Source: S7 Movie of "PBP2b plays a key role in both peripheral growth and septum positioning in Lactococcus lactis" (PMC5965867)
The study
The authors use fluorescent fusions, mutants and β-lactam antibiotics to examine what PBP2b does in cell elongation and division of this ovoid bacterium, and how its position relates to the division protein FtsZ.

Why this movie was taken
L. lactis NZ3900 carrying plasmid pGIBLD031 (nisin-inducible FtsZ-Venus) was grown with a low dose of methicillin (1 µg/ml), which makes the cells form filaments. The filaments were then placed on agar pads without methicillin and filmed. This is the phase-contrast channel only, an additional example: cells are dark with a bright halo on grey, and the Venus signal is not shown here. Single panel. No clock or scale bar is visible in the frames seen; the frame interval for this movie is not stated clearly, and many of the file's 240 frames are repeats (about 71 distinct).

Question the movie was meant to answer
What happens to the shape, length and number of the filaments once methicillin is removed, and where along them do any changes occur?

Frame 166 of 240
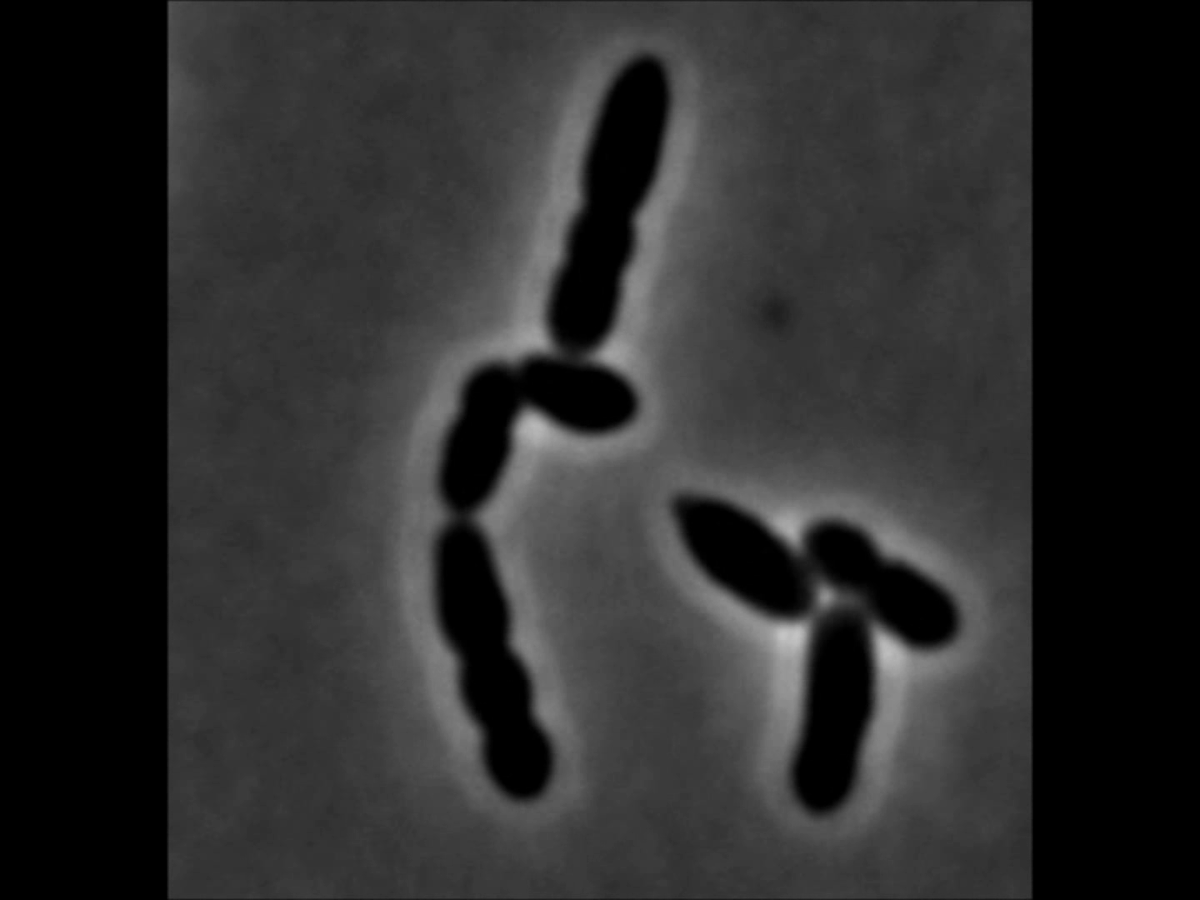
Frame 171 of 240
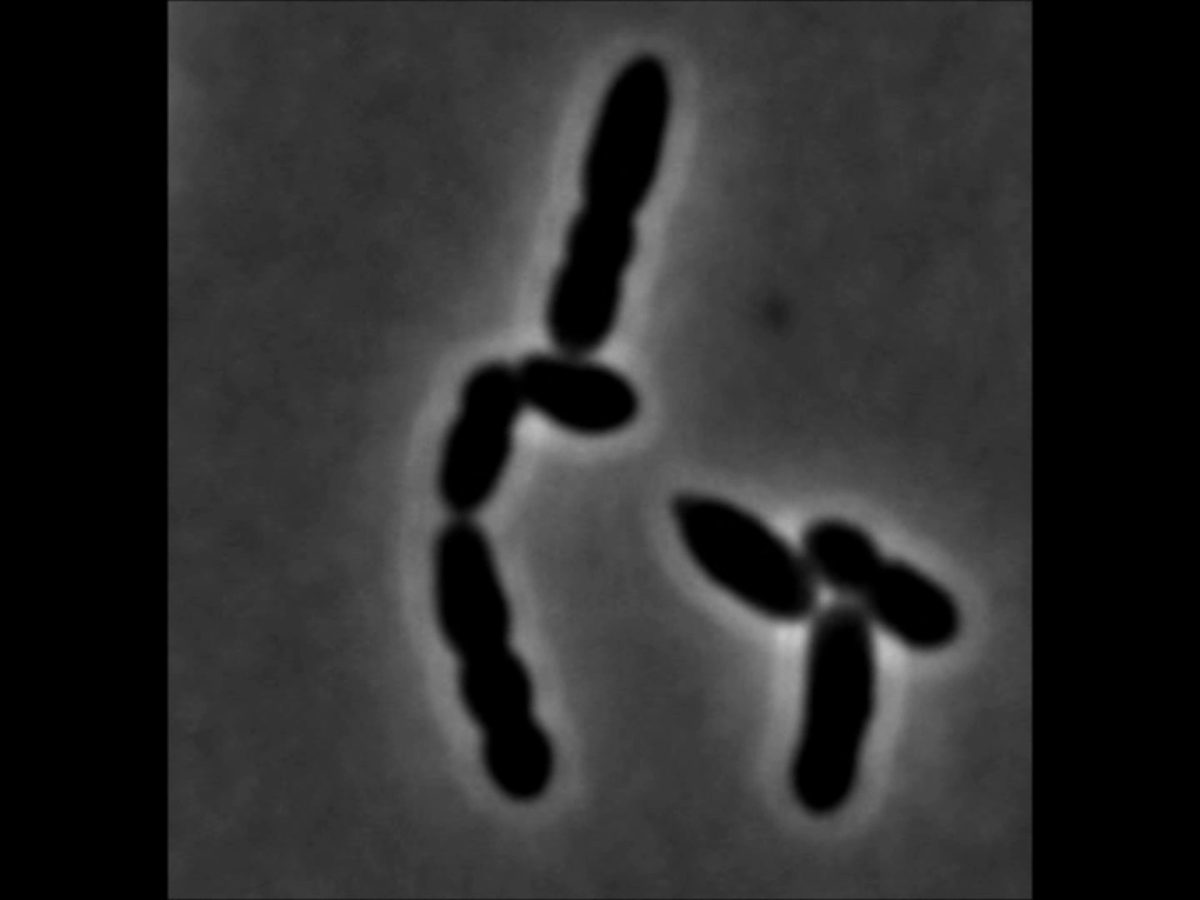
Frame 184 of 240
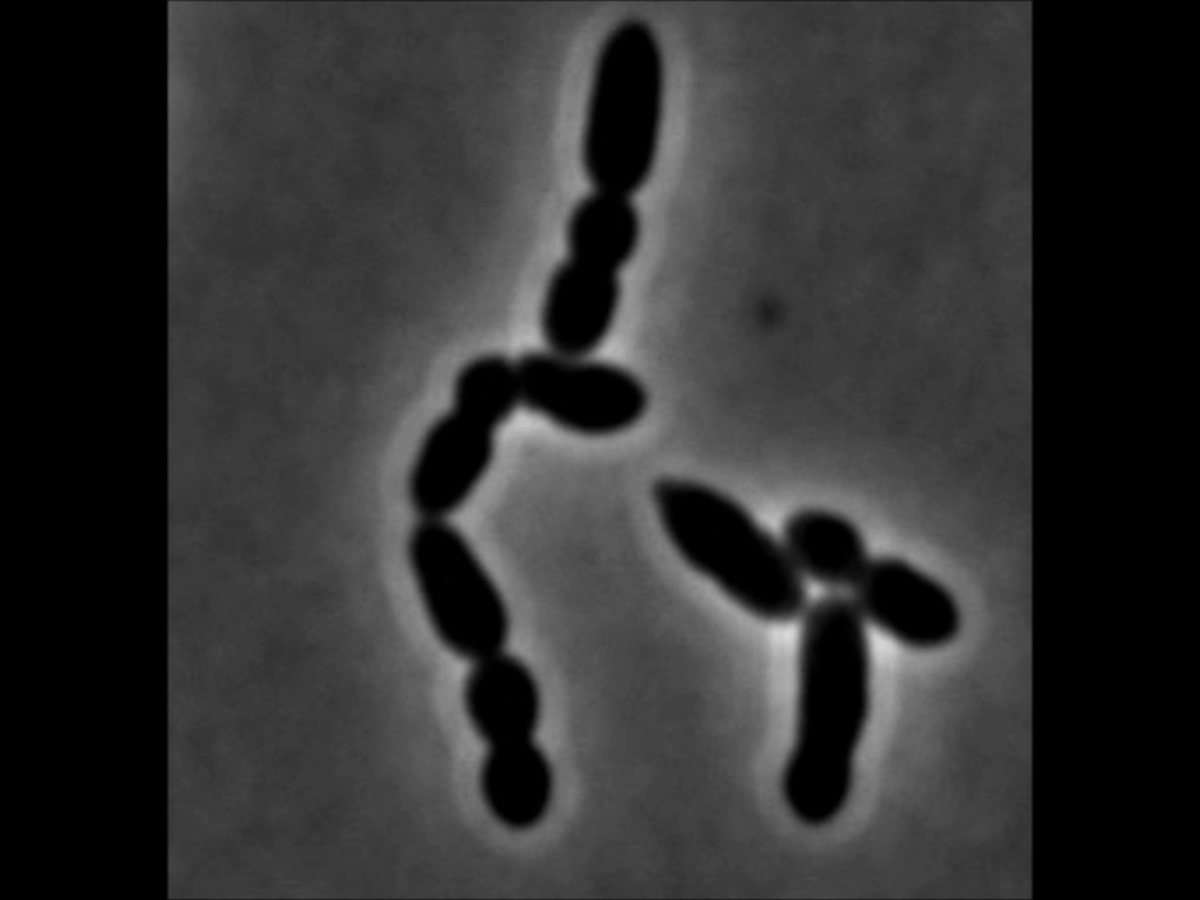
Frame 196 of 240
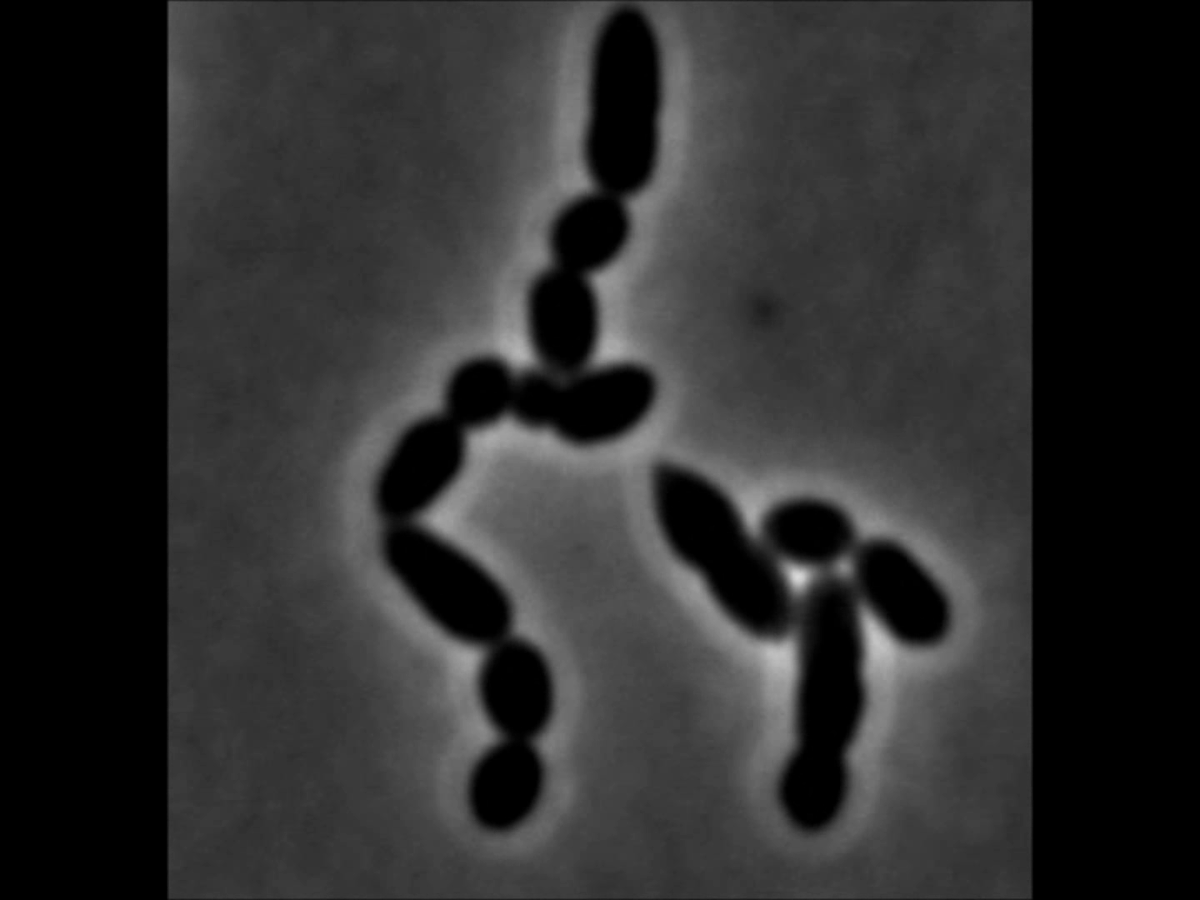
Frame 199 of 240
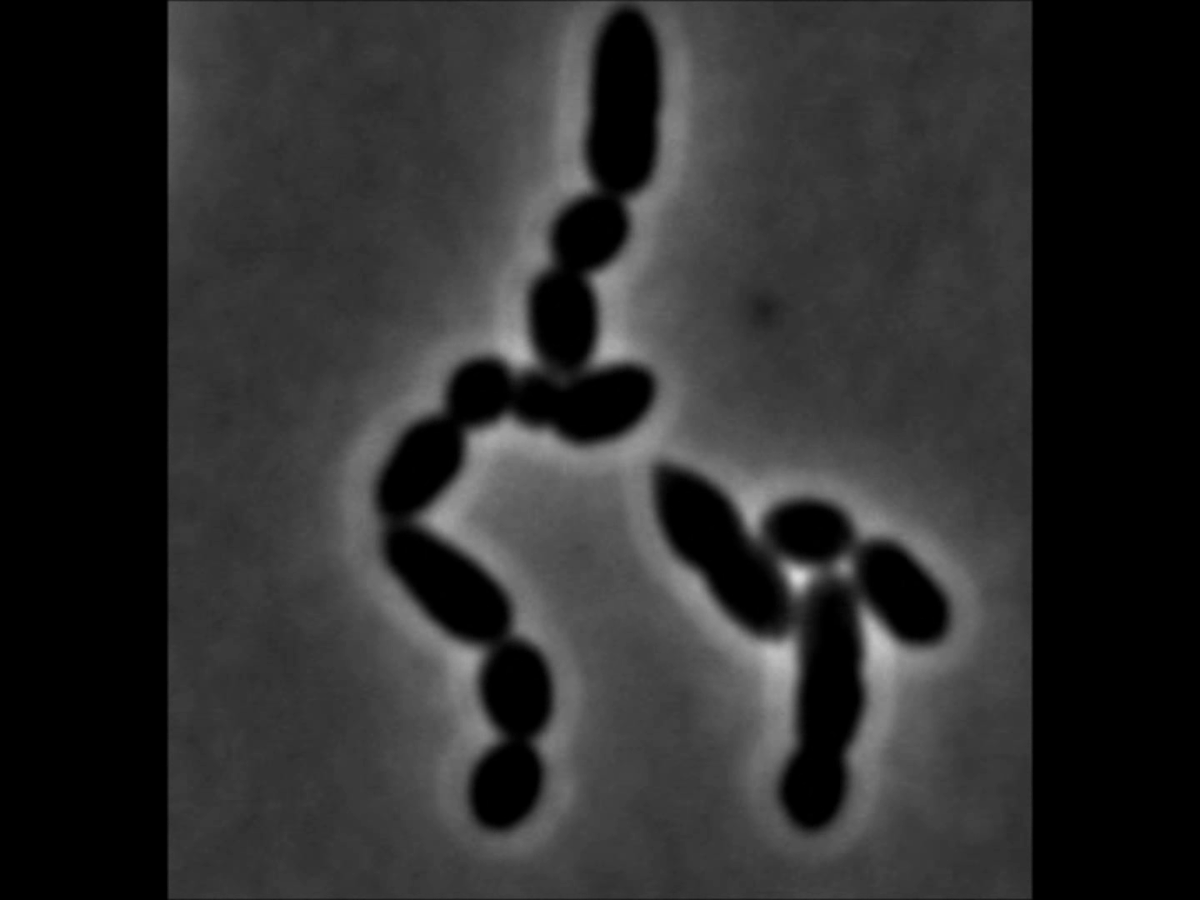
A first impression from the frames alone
Both sisters divide off-centre, at mirrored positions close to the septum they share. Seen: by 166 the half nearer the lower end cell has a notch close to the sister junction. By 184 the other half also has an off-centre notch, again on the side facing that junction. By 196–211 two small products sit back to back at the shared septum, each with a longer partner on its outer side. The notes record the two notches separately and do not mention the mirror arrangement. Established: in the related pneumococcus, MapZ and FtsZ rings start at the parental septum and move outward to the future daughter equators. Inference: if lactococcal rings behave similarly, septal enzyme recovering after methicillin could fire a ring before it reaches the equator, giving matched small cells on both sides of one septum. Two rings left beside the main one in the filament, or chance, are alternatives. This is one sister pair only.

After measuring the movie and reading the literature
Sister bacteria pinch off-centre, near their shared wall
In one pair of sister lactococci recovering from methicillin, both divided about a third of the way in from the wall they share, at places reached by a pair of division-protein rings that had moved outward from that wall.

The first reader saw both halves of the middle cell divide off-centre, near the septum they share. That is there, in 1 of the 7 sister pairs I could score. The film has 16 real time points, 10 minutes apart. In straightened profiles the lower sister's septum lies at 0.34-0.38 of its length from the shared septum once notched on both sides, and the upper sister's at 0.31-0.37. Wild-type septa in the paper deviate by no more than 6% from the middle. The mirror is loose: by frame 222 the inner products measure 77 and 49 pixels.

What counts against a wider claim comes first. Four other pairs in S7 and two in S5 do not show it. In S5, the left sister of the median pair divides near its middle. The untreated control S1 is small and poorly measured: four of five profiles give 0.42-0.50, one gives 0.23 through what I take to be a clipped window. The interval from parental to daughter notch, 40-60 min, is not clearly shorter than the roughly 60 min read from Fig 1A.

The matching fluorescence film tests where the rings came from in this pair. After correcting a fixed offset, the middle cell has one FtsZ band at 40-50 min. By 70 min there are flankers about 20 pixels either side of the constriction. They move out to 40-50 pixels, and the notches form there. So the rings were not parked at these sites from release, and they share an origin, which gives the mirroring a plain reason. At 100 min they were about 30% of the way along each sister. That they fired too early, and that recovering septal enzyme made them, is untested: no enzyme, MapZ or wall age was imaged. A correct old/new wall boundary, or chance in a filament with generally disordered septa, remains possible.

The paper already describes the core process: lateral rings form symmetrically beside a constricting ring and become the next septa. Its S7 Fig shows this filament but stops at 100 min, and I found no septum positions for reverting filaments. Pneumococcal work shows FtsZ rings moving out from septa with MapZ, and minicells when MapZ is defective. What is left as new is one off-centre, roughly mirrored pair. Many released filaments, with one sister's septum position plotted against the other's, would be needed to say more.

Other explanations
1) Rings stop at a correct old/new wall boundary that is off-centre (about 20%). For: distance at constriction, 0.6-0.9 µm, is near half a normal newborn. Against: sisters are about 1.6-1.9 µm at 100 min, not overlong. Untested without wall labelling.
2) Chance pairing of two off-centre septa, or generally disordered septum placement after drug (about 20%). For: 1 of 7 pairs; inner products differ 1.6-fold; other S7 cells fire two septa each. Against: common ring origin seen in fluorescence.
3) Static rings left over in the filament (under 5%). Against: one band at 40-50 min, then flankers that move.
4) Contact or kink artefact (about 5%). It spoils f207 and one side at f192 in the upper sister; the lower notch is clean from f177 and the upper is two-sided at f222.
FtsZ-Venus expression or illumination may contribute; the S1 control is too small to exclude it.

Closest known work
Nearest: PMC5965867 (source, opened): the same paired lateral rings that become the next septa; second-round septum position and sister mirroring not measured in the parts read. PMC6386697 (opened, passages): pneumococcal FtsZ/FtsA/EzrA rings move out continuously from mature septa with MapZ; same paired origin, no drug release, no off-centre sisters in the passages read. PMC4931243 (opened, passages): MapZ rings split and reach daughter equators; mapZ mutants give minicells; sister pairs not compared. PMC8687745 (abstract only): regulators of pneumococcal Z-ring placement. Left as new: one off-centre, roughly mirrored sister pair in a released filament.

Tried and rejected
General rule rejected. S7 pairs against it: right-filament left/mid pair near-central (left 94/216=0.44 at f207; mid about 0.42 by eye, a check, not resolved by the profile); top/middle (top septa at 0.30 and 0.49, f177; middle splits near its centre); bottom/rest (0.47 and 0.74, f177); mid/lower-right (0.72 at f207). S5 right-septum pair: 169/445=0.38 on one side, the other toward the far end.
S7 lower end cell: both bands of a doublet (112, 156 at f132) became septa with none between, so rings misplace in more than one way.
S1 control is weak: of five profiles, four give 0.42-0.50, but only the f117 width is clear of the clipped measuring window; the fifth (f177) gave 51/222=0.23, which does not match the notch I see near the middle and which I judge a clipping failure.
Raw overlay put bands outside the cells; corrected by a near-constant offset. S5 f102 polyline first missed the cell and was redrawn. Six searches found no report of mirrored off-centre division.

